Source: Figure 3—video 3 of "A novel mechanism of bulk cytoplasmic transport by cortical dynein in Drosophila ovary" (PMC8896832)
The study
The authors examine how material gets from nurse cells to the oocyte, which are joined by cytoplasmic bridges called ring canals, and what part the microtubule motor dynein plays.

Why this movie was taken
To follow a particle that is not a normal motor cargo. GEMs are Sapphire-tagged encapsulin proteins that self-assemble into fluorescent spheres of about 40 nm, here expressed in the germline and shown as bright signal in greyscale. A control egg chamber and a Dhc64C-RNAi egg chamber (germline knockdown of dynein heavy chain) are filmed live by spinning disk confocal. The two are probably shown one after the other, control first, but this was not confirmed from the frames available. Per the methods, one image every 2 s for 2 min; a clock in seconds is printed (120 sec in the last frame). Scale bars 20 µm. No cell is labelled in the frame seen.

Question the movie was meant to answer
How do GEM particles behave in a control egg chamber and in one with dynein heavy chain knocked down?

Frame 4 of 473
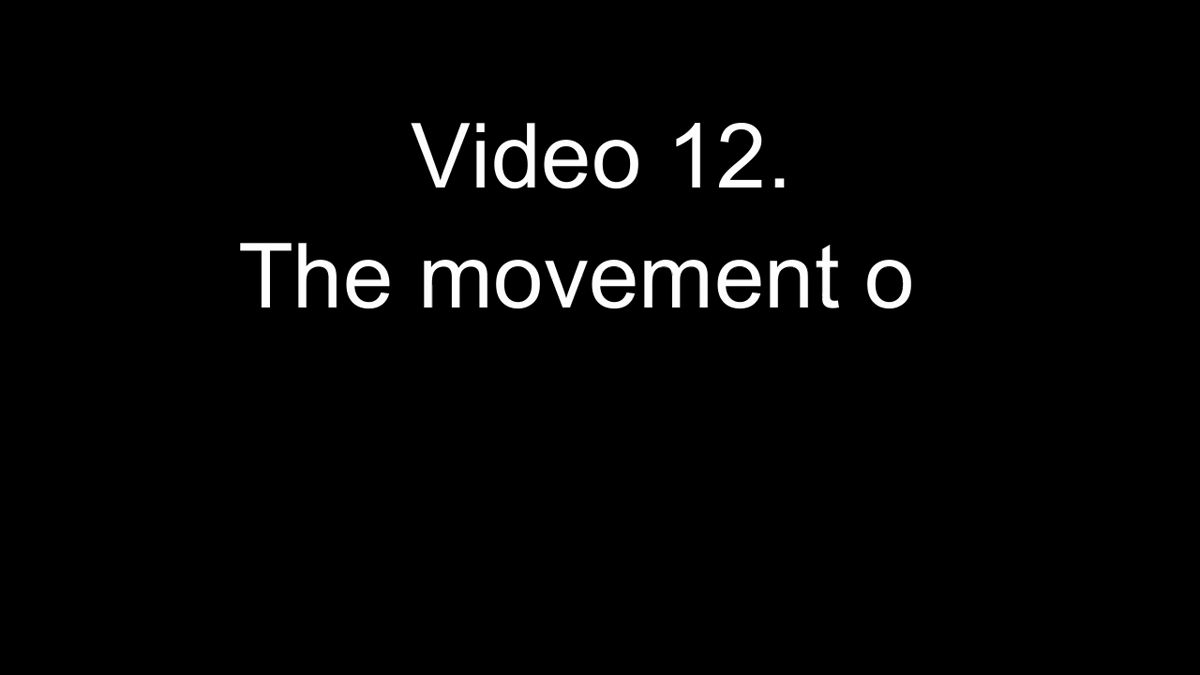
The Drosophila egg chamber is a cyst of 16 sister germ cells, 15 nurse cells and one oocyte, wrapped in somatic follicle cells. The polyploid nurse cells make RNA, proteins and organelles, and the oocyte, largely silent in transcription, grows on what reaches it through the ring canals. In earlier work, dynein was shown to walk along microtubules toward their minus ends and carry selected cargoes, such as mRNA complexes, through these bridges.

GEMs test a different possibility. These 40 nm encapsulin spheres are foreign to the fly and should have no adaptor linking them to a motor, so they ought to report how the cytoplasm itself behaves. If they only jiggle, diffusion probably dominates. If neighbouring particles drift together, and particularly if they stream through a ring canal, the cytoplasm is probably flowing in bulk. Knocking down dynein heavy chain in the germline then asks whether such motion needs dynein, though a static chamber could also reflect disturbed microtubules or an earlier growth defect.

No egg chamber is in view yet: the frame holds only a partly written title announcing "the movement o…", so neither genotype's particle behaviour can be judged.

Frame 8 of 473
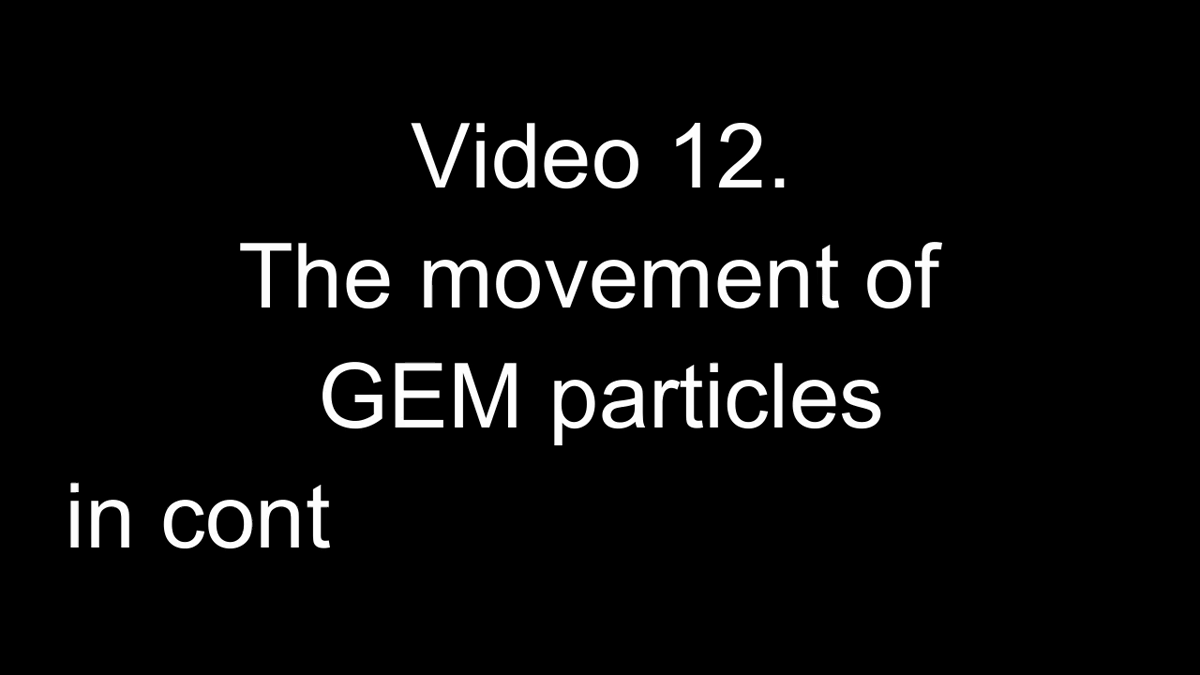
No germ cell or GEM particle has come into view yet, so nothing can be said about how the cytoplasm moves in either genotype. The title has only grown to "The movement of GEM particles in cont…", presumably "control", which confirms that the particles are the subject and suggests that the dynein-intact chamber is named first.

That control sets the baseline. A particle of about 40 nm is somewhat larger than a ribosome, so in crowded cytoplasm it should wander randomly, with its displacement growing only as the square root of time. Carriage by a flow would instead add distance steadily and in one direction. With an image every 2 s over 2 min, the two should separate: diffusing GEMs would blur or jump without a shared heading, whereas GEMs swept by a current would keep a common course across many successive images.

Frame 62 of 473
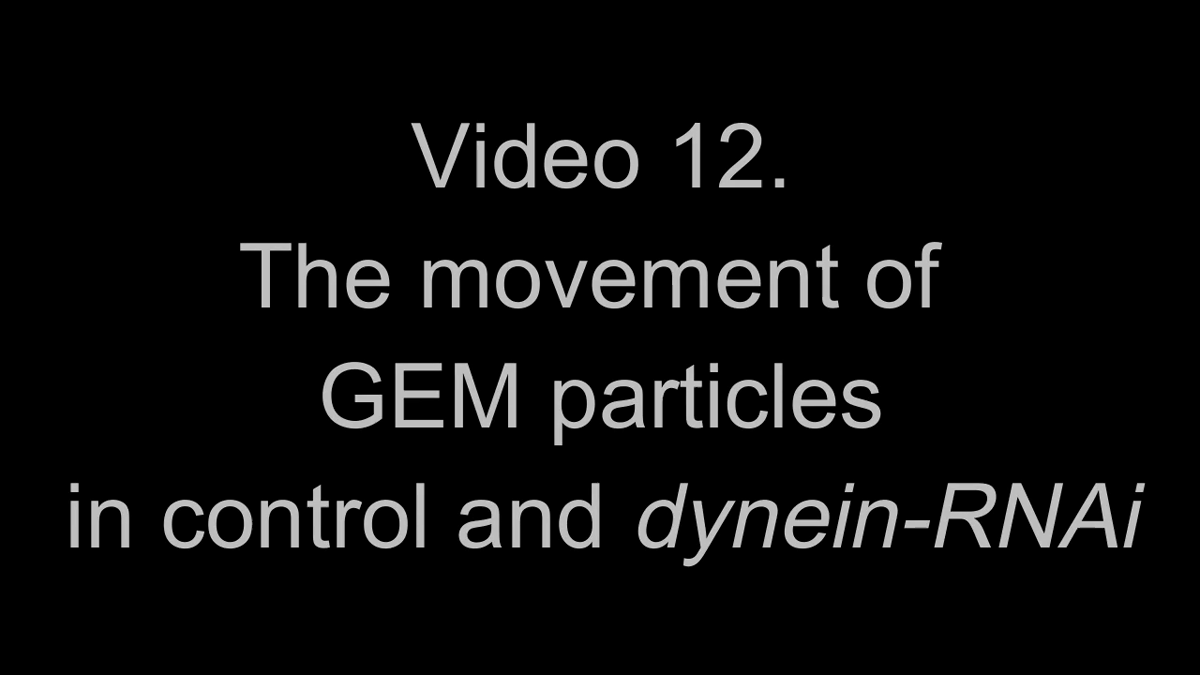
No germ cell or GEM particle is in view yet; the completed title, "in control and *dynein-RNAi*", confirms only that the dynein-intact and dynein-depleted germlines are to be compared.

The heavy chain carries dynein's ATPase ring and microtubule-binding stalk, so depleting it should disable the whole motor rather than one cargo pathway. Because the knockdown is germline-specific, the follicle cells should keep their dynein. In earlier work, losing dynein very early prevented an oocyte from being specified, so the knockdown here probably acts after that step.

If GEMs do depend on dynein, they need not be its cargo: the motor could drag fluid along with large organelles, or, if anchored, push microtubules that stir the cytoplasm. Motion that persists after knockdown would instead point to residual dynein, kinesin-1, actomyosin-driven pressure or simple diffusion.

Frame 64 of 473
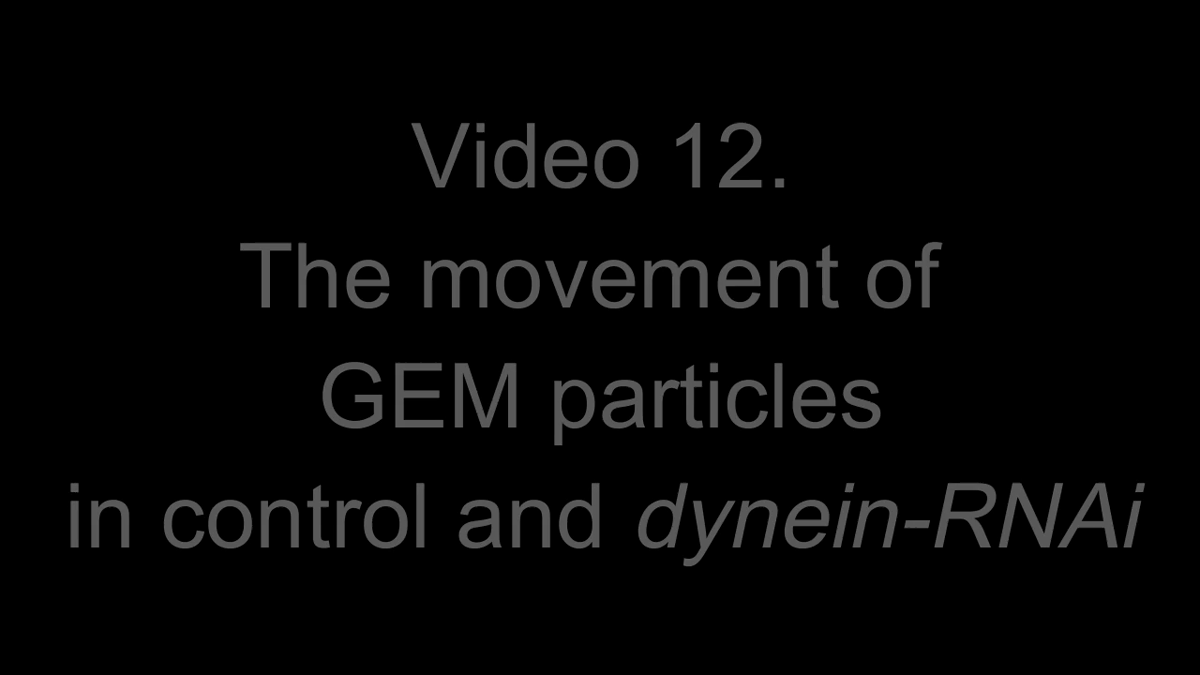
The germ cells and their GEM particles are still out of view: the title is only fading out, so this interval says nothing about cytoplasmic movement in either genotype.

One point will matter once the chambers appear. In other work, ring canals in growing egg chambers were measured at several micrometres across, around a hundred times the width of a 40 nm GEM. The canal should therefore not sieve out single particles, and any difference between control and dynein-depleted germlines would more likely reflect what drives the cytoplasm than whether GEMs fit through, unless the knockdown leaves canals narrowed or plugged by organelles.

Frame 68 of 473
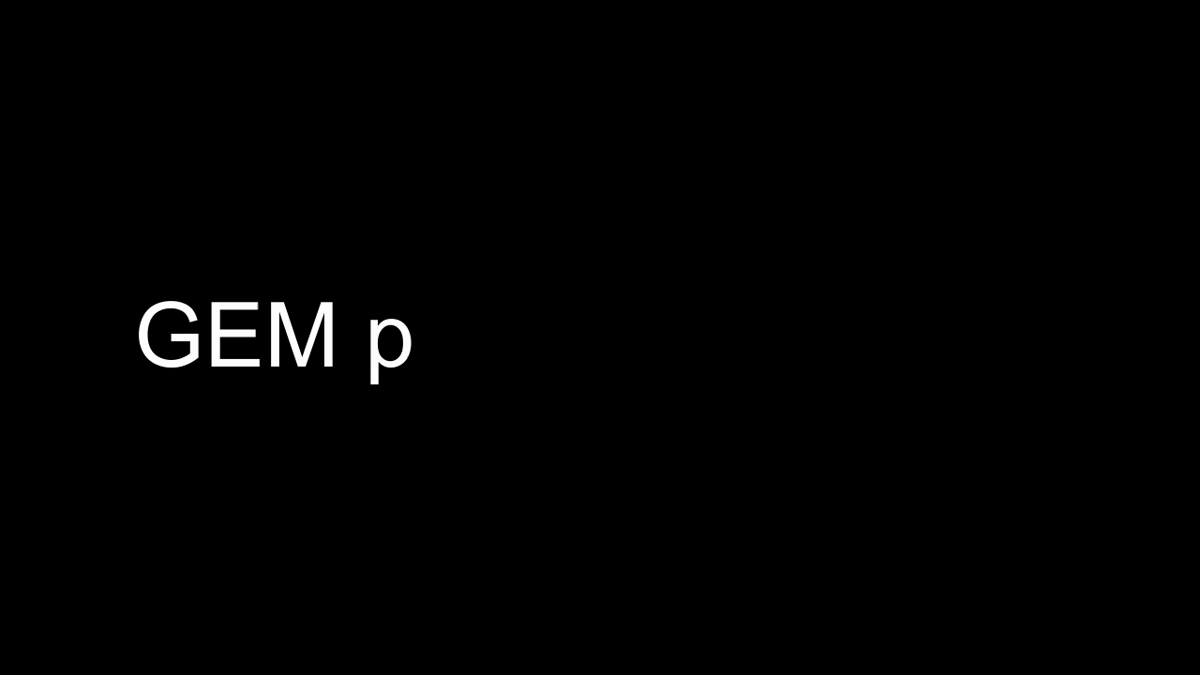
No germ cell or GEM particle is in view yet, so cytoplasmic movement still cannot be judged in either genotype. A second caption has begun, "GEM p…", presumably "GEM particles", and it does not yet say which genotype comes first.

The particles' size should help in reading the cells once they appear. At about 40 nm, an assembled GEM sits near or above the upper limit measured for passage through nuclear pores. Nurse cells become polyploid by endocycling, without dividing, so their nuclei should rarely if ever take in particles made in the cytoplasm. Their large nuclei would then probably stand out as GEM-poor areas, giving fixed landmarks: particles moving past a still nucleus would suggest that the cytoplasm itself is moving, whereas nucleus and particles shifting together could simply mean that the whole chamber has drifted.

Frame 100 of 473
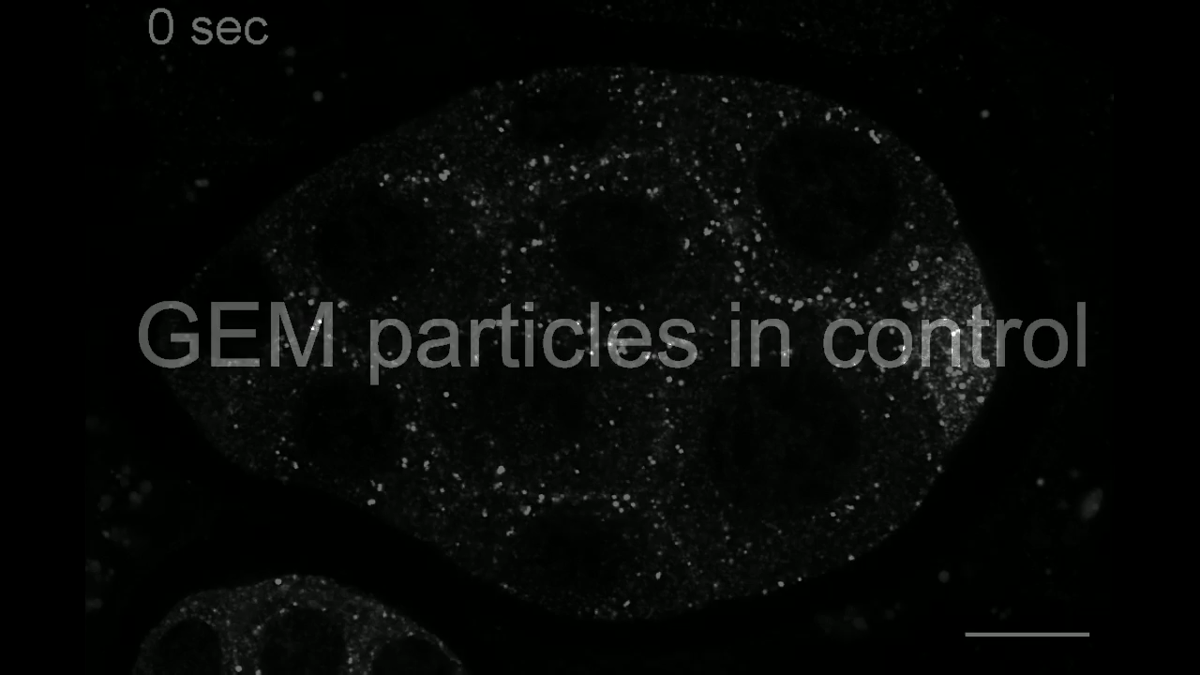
The control germline, with dynein intact, now appears at 0 s, and its oocyte already holds more GEM signal than its nurse cells. The densest signal fills a small cap at one end, presumably the oocyte at the posterior pole. GEMs may have accumulated there by passing through ring canals, but one time point cannot show movement, and retention or yolk autofluorescence could contribute.

The nurse-cell nuclei are dark and round, supporting the earlier expectation that GEMs stay out of them, so they can serve as landmarks. The surrounding follicle layer is also dark, as germline-specific expression predicts.

The brighter cytoplasmic spots are typically about 0.7 µm across and the largest exceed 1 µm, bigger than a blurred single 40 nm particle should look. They are probably GEM clusters, which would diffuse more slowly than single particles, making any fast, directed travel easier to recognise. Some spots line up between nuclei, probably near nurse-cell borders.

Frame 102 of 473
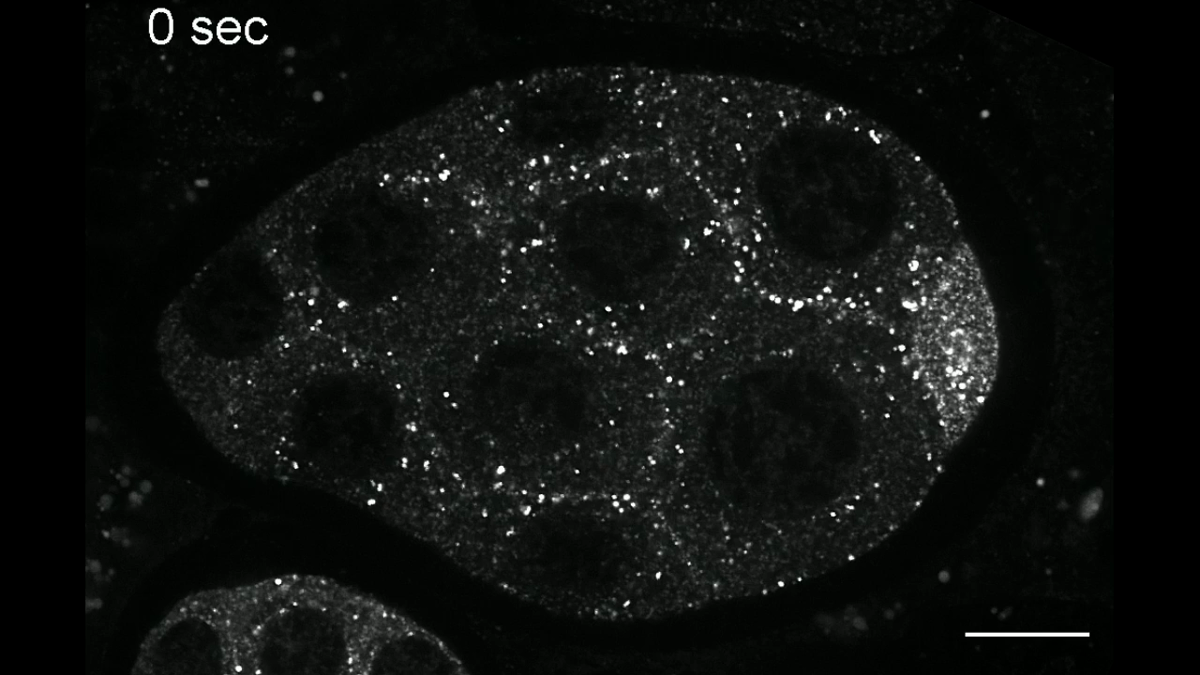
The control germline has not moved on: the clock still reads 0 s and the clusters keep their places, so the brightening is only the title fading and says nothing about transport.

The clear view does reveal two GEM populations. Besides the large clusters, a fine speckle fills the nurse-cell cytoplasm, probably single or few GEMs, and it is these small particles, as well as clusters, that are dense in the oocyte. The germline is about 135 µm long with an oocyte only about 15 µm deep, suggesting mid-oogenesis before the oocyte's main enlargement, when yolk is probably still sparse and autofluorescence a weaker explanation for its signal.

Clusters trace a curved row between the two posterior nurse-cell nuclei toward the oocyte. They probably lie along the cells' shared border, perhaps held near the cortex; no ring canal is marked, so this need not be a transport route.

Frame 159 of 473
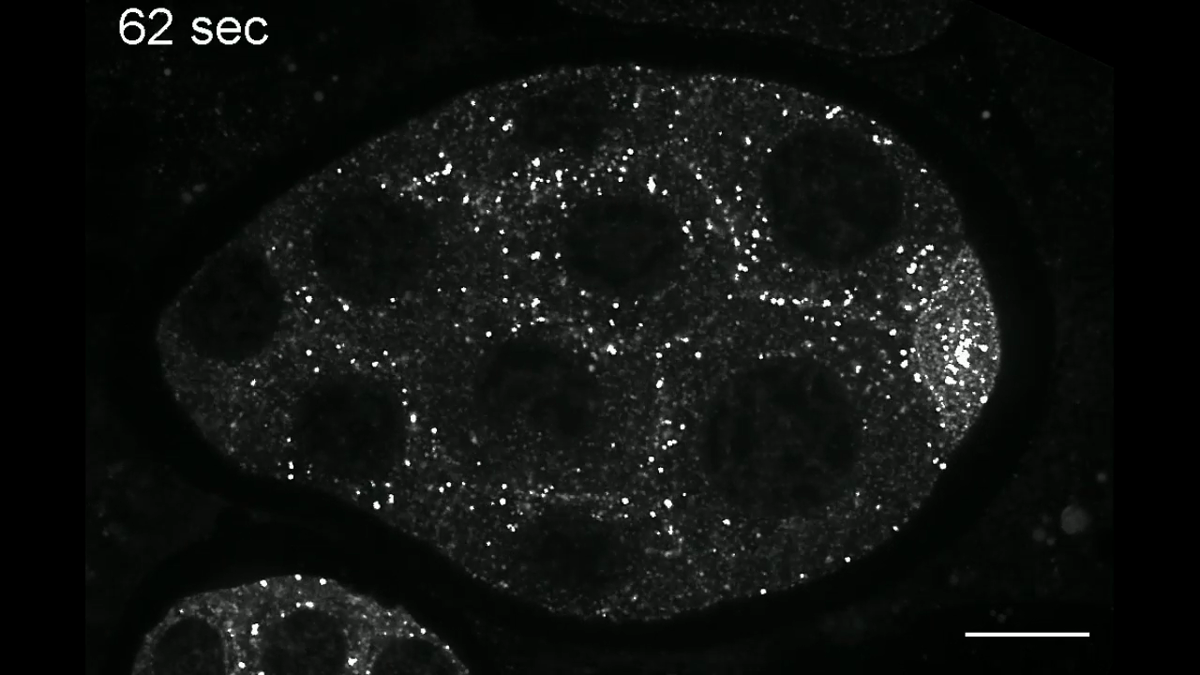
In the control germline, the cytoplasm is active within a minute: from 0 to 62 s about half of the nurse-cell GEM clusters that can be followed move by more than 0.7 µm, while the nuclei and germline outline barely shift, so this is movement inside the cells rather than drift of the whole chamber. Some clusters run almost straight for about 10 s at roughly 0.13 to 0.2 µm/s, as often away from the oocyte as toward it, and close neighbours move largely independently. That fits local pushing or carrying along differently oriented tracks better than one stream toward the oocyte. Other clusters hardly move. The row between the two posterior nurse-cell nuclei persists, but its clusters re-space, meet and become less continuous by 62 s.

The posterior cap is now labelled as the oocyte. Large clusters become more prominent in its middle through 24 and 40 s, forming a loose group by 62 s. They may be stirred together, enlarge where they lie or be supplied from the nurse cells, but no cluster can be followed through a ring canal here. Clusters rising from another depth, or a slight focus shift, could also contribute, so the grouping is not yet evidence of import. Whether dynein drives the motion awaits the knockdown.

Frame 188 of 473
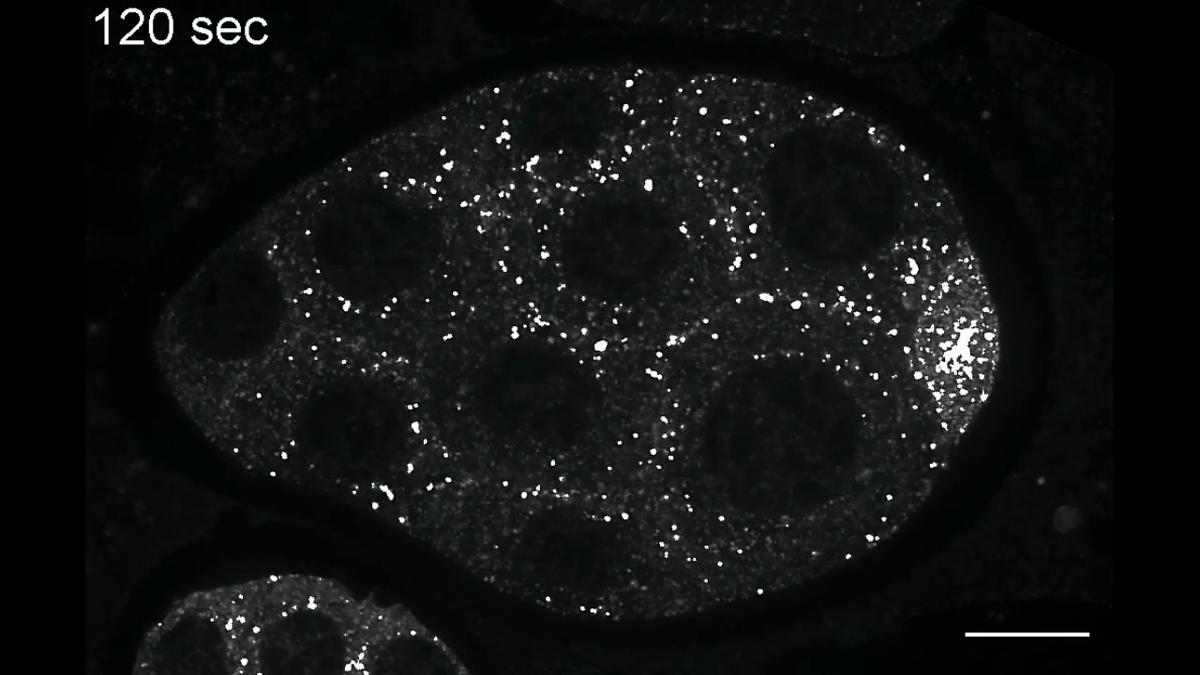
By the end of its 2 min recording, the control oocyte has built a dense central GEM mass. The loose group at 62 s tightens step by step through 80 and 100 s and becomes nearly continuous by 120 s, its largest bright patch growing from about 7 to 22 µm². Yet the clusters that can be followed inside the oocyte show no net travel inward, and the fine speckle between them weakens. The mass therefore probably grows largely in place, with GEMs and small clusters sticking to clusters already there, rather than by a current sweeping large ones inward. Fine GEMs drawn in from the margin would escape this test. Clusters elsewhere, including in the neighbouring chamber, also grow bolder; nurse-cell speckle hardly changes, so uniform display rescaling is an unlikely cause, but clustering throughout the germline or slow focus change may add to the gain. No cluster can be followed through a ring canal, so import remains unproven.

The nurse cells move their clusters unevenly. The row between the posterior pair keeps re-spacing, yet a large cluster beside a central nucleus and several near the outer cortex barely shift for a minute. The driving force is probably local, with some clusters tethered or in quieter cytoplasm.

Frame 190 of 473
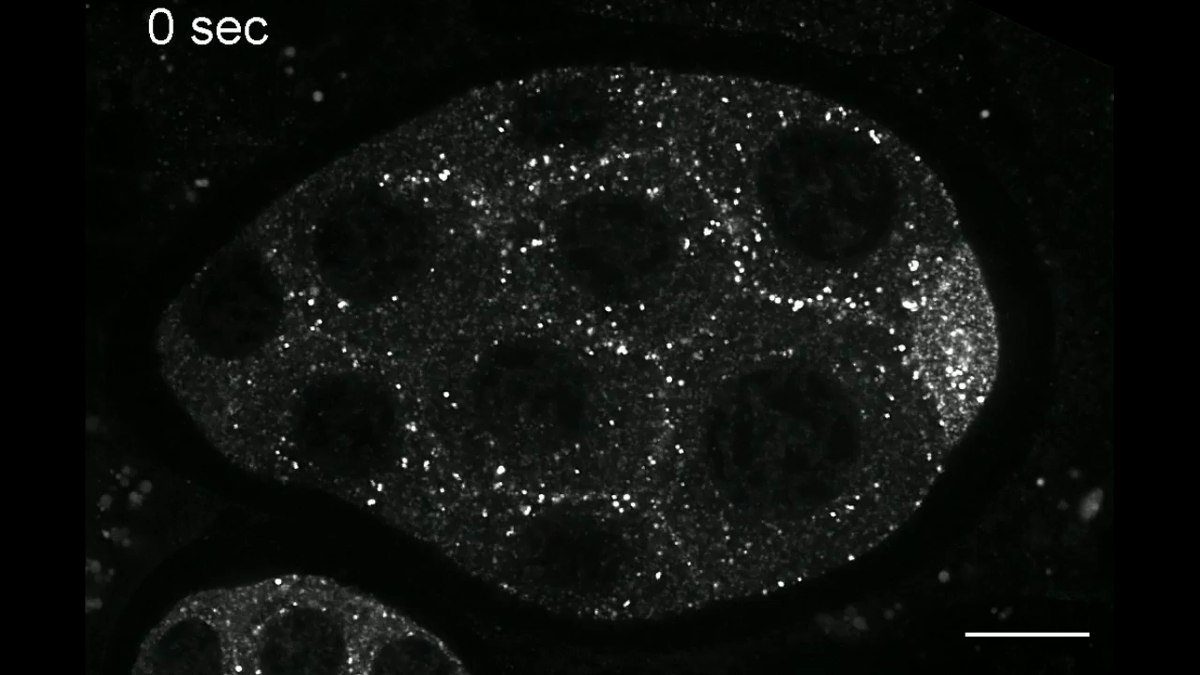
The control egg chamber has not dispersed its central GEM mass: the clock is back at 0 s with the same nuclei, oocyte and neighbouring chamber, so this is almost certainly a replay rather than the knockdown. It sets the start directly against the end.

Over 2 min the oocyte goes from mostly fine GEM speckle with a few modest clusters to large clusters packed in its middle, where nearly a third of its brightest signal already lay at 0 s. Its outline barely changes and its fine speckle falls by about a tenth, so GEMs are probably aggregating or being redistributed within the cell, with some addition possible. Between the posterior nurse cells, the nearly continuous chain becomes fewer, larger and wider-spaced clusters covering about the same total area. That fits merging along the border; there is no measurable loss from the chain to match the oocyte's gain.

Clusters in the neighbouring chamber are also bolder at 120 s, so part of the change may be general clustering or slow focus change. The oocyte's central position for its mass is firmer evidence than the mass's brightness.

